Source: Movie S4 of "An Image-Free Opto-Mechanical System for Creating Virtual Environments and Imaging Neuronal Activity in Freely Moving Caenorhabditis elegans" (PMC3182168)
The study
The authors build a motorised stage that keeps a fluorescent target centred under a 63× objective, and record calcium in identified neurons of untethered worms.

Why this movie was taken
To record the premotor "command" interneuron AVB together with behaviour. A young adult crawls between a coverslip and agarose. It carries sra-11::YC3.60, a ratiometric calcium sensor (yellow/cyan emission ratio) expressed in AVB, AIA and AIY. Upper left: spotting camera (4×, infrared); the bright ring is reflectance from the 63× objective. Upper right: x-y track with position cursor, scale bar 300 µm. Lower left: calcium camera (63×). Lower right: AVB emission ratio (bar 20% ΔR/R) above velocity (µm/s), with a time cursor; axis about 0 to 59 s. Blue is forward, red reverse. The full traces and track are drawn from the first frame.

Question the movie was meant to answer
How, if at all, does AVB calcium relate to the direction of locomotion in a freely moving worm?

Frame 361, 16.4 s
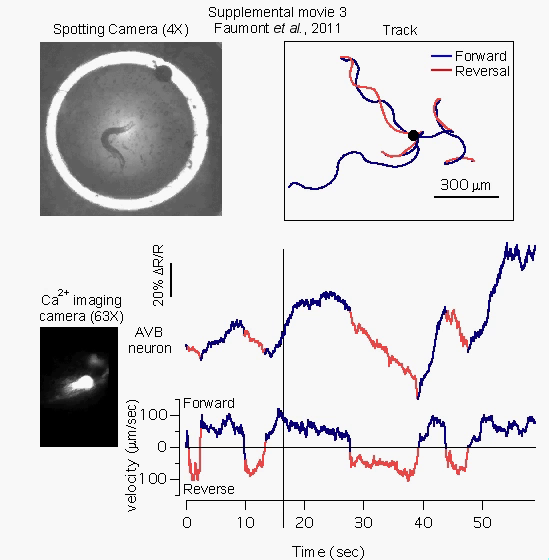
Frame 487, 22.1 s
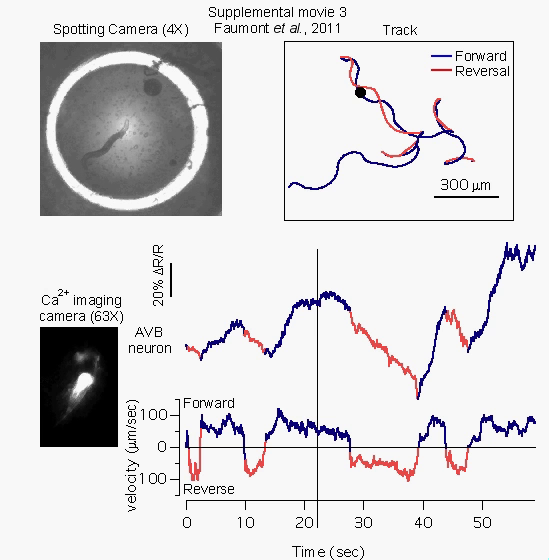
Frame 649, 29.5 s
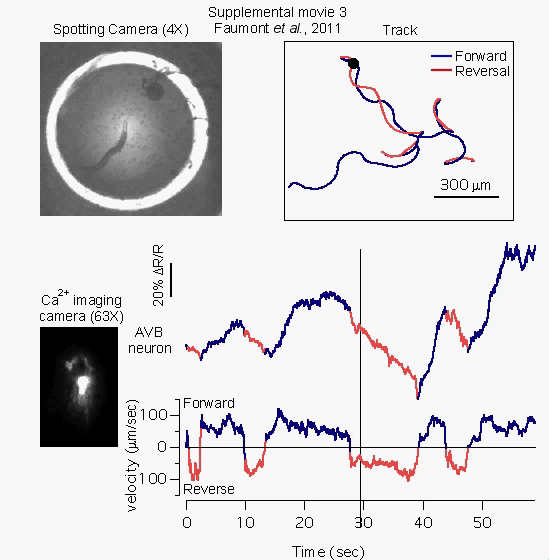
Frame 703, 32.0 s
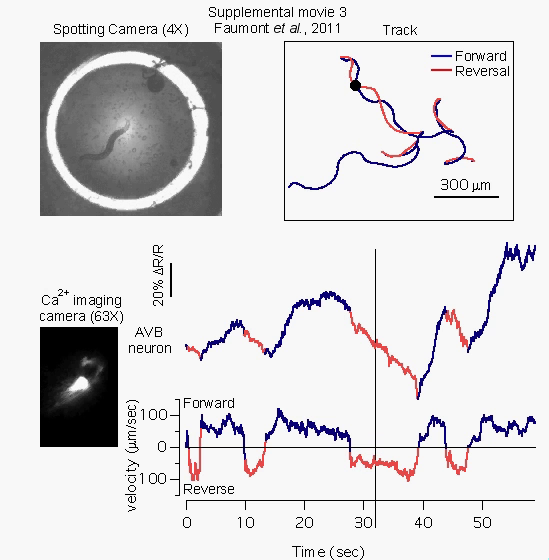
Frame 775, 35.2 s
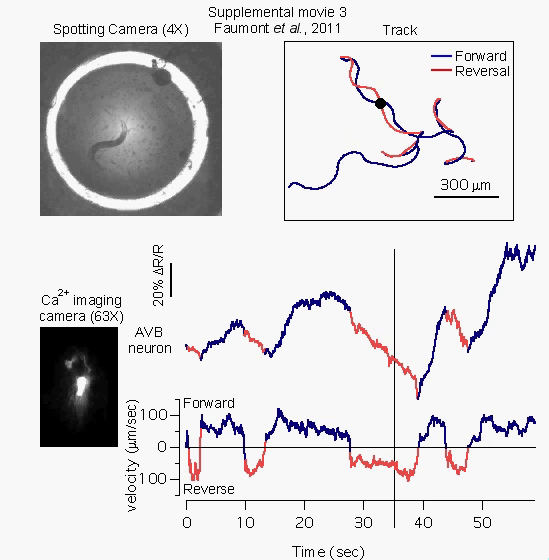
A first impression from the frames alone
AVB calcium starts falling about 3.5 s before the longest reversal, while the worm still crawls forward. Seen: the ratio peaks near 24 s and loses about 10% while forward velocity sags from about +55 to +40 µm/s. Velocity crosses zero only near 27.6 s, and the fall then steepens. None of the other switches in this movie shows a lead this long. Inference: forward drive may decay before the reversal circuit takes over, so AVB calcium might carry an early sign of some switches, perhaps spontaneous ones that end long runs. Alternatives are adaptation on a long plateau, the gradual slowing itself, or head movement. This is a single case, and the dip near 57 s was not followed by a reversal within the recording.

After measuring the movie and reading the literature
Forward neuron fades seconds before one reversal
In one crawling worm, calcium in a neuron that drives forward movement began to fall about 3 seconds before one of three reversals, but a similar dip also happened without a reversal and the head was swinging at the time, so it cannot be called a warning signal.

AVB helps drive forward crawling in C. elegans. The first reader saw AVB calcium turn down while this worm still crawled forward, before its longest reversal. Whether this foretells the switch could not be tested here, and the counts do not favour it: only 1 of 3 measurable reversals has a lead over 1 s, and one similar fall was not followed by a reversal.

The fall itself is real. In the digitised trace the ratio peaks at 24.5 s and has lost about 8% ΔR/R when velocity crosses zero at 27.5 s, a lead of 2.5-3.0 s. That far exceeds trace noise (0.56%), and the track cursor shows forward movement until about 27 s.

The counterexample, at 55.6-56.8 s, loses 7.3% during forward crawling and recovers; it is slightly steeper than the pre-reversal fall. Both falls overlap head swings in the same direction. Over all forward frames the fast part of the ratio follows head angle (r = 0.66), but within this run alone the correlation is no better than chance. Head angle calibrated on the last seconds predicts about half the loss by 26.5 s and under a quarter by 27.3 s, and an equivalent earlier swing gave no fall. The run had also been slowing since about 16 s; a leaky follower of velocity peaks before the switch, but such models failed on held-out data. Artefact is not excluded: the displayed soma is saturated, this worm has no AIA control, and filtered image brightness follows the ratio within the run (r = 0.54), although unfiltered brightness does not. Bleaching does not fit, because the ratio later reaches its maximum.

The paper plots this trace in Fig. 5 B3, where the downturn is visible. Two other animals in Fig. 5 show late sags by eye; in one the AIA control sags too, in the other it is flat. The average of 40 switches is nearly flat for most of the preceding 2 s, too short a window for a 3-s lead. The text does not discuss a lead, and the two other movies opened contain no AVB.

In print, population activity including AVB predicts motor commands ahead of time, and crawling slows before pauses. I found no report of AVB alone falling seconds before reversals, but the search was limited. I judge the observation real and its meaning undecided: about 48% ordinary fluctuation mixing slowing and head swing, 25% early loss of forward drive. A useful test would align AVB with AIA from at least 5 s before reversal, sorted by run length and matched for speed and head phase.

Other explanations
1. Early loss of forward drive before the switch (about 25%). For: the part of the fall not predicted by head angle; late-run sags in Fig. 5 B1 and B2 (about 15% and 8%, over about 3 s and 2 s, by eye), with AIA flat in B2. Against: 1 of 3 switches here; a non-switch fall of similar size; the average of 40 switches (C2) is flat for most of the 2 s before zero, though its window is too short for a 3-s lead.
2. AVB as a leaky follower of velocity, trailing the slowing (about 14%). For: the model fitted to the whole movie (R2 0.72, tau 3.9 s) peaks at 21.9 s and loses 5% by 27.5 s; a direction-only version shows no early fall. Against: the two fit almost equally (rmse 10.2 v 10.7%), errors exceed the effect, and with 14-39 s held out all versions predict no early fall and have negative R2.
3. Motion, focus or tracking artefact (about 13%). For: head swing coincidence; the displayed soma is saturated and its thresholded area dips from about 206 to 155 at 25.8 s, then recovers; over 17-27 s the high-passed summed brightness follows the ratio (r = 0.54, 4% of shifts as large); across the whole movie the ratio correlates with soma area (0.59) and faint blob brightness (0.39), which real calcium change could also give; AIA in B1 sags at the same moment by roughly half the AVB sag. Against: ratiometric probe; unfiltered over 18-27.4 s the ratio does not follow area, sum or blob (r = -0.19, -0.06, -0.26); AIA flat in B2. This worm has no AIA trace.
4. Bleaching is unlikely because the ratio later reaches its maximum. Adaptation on a plateau is not excluded.

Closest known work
Nearest overall: PMC3182168 (source, opened) plots the same trace and does not discuss the lead; its average shows no clear early fall.
Nearest other paper: PMC6624016 (Brennan & Proekt 2019, passages opened). Same: neural activity, including AVB among 15 neurons, foreshadows motor commands, up to 30 s ahead. Differs: a population model on existing whole-brain recordings, not AVB alone in a crawling worm.
- PMC4798983 (Roberts 2016, passages opened): locomotion gradually slows before the pause state; AVB ablation lowers forward speed and shortens forward dwell time. Behaviour and ablation, not AVB imaging.
- PMC6892467 (RID imaging, passages opened): a forward-active neuron, aligned from -3 s, falls at forward-to-backward transitions; different neuron, no lead stated in the passages read.
- PMC8570696, PMC12768384, PMC8439659: passages opened; AVB forward-associated; no lead found there.
- PMC3970007 (passages opened): AVA; nothing on AVB.
Kato 2015, Kawano 2011 and Kaplan 2020 are cited there but were not opened.
Left as new: only the description of a single 3-s AVB lead in this worm; the trace itself is already published.

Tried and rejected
- Leaky-integrator models of velocity, direction and saturated velocity: failed on the held-out segment, so they do not decide.
- First two camera measurements used a wrong crop that included white panel and text; discarded. Corrected crop: a check.
- Soma area and raw brightness as explanation: no positive unfiltered correlation over 18-27.4 s, but filtered summed brightness does correlate over 17-27 s (r = 0.54), so artefact is not excluded.
- Head angle as a full explanation: insufficient, and not above chance within this run alone.
- Not run because data are absent: many-worm alignment, AIA control for this worm, matched non-switch times, AVB silencing.
- Last literature search was refused, so absence in print is weakly tested.

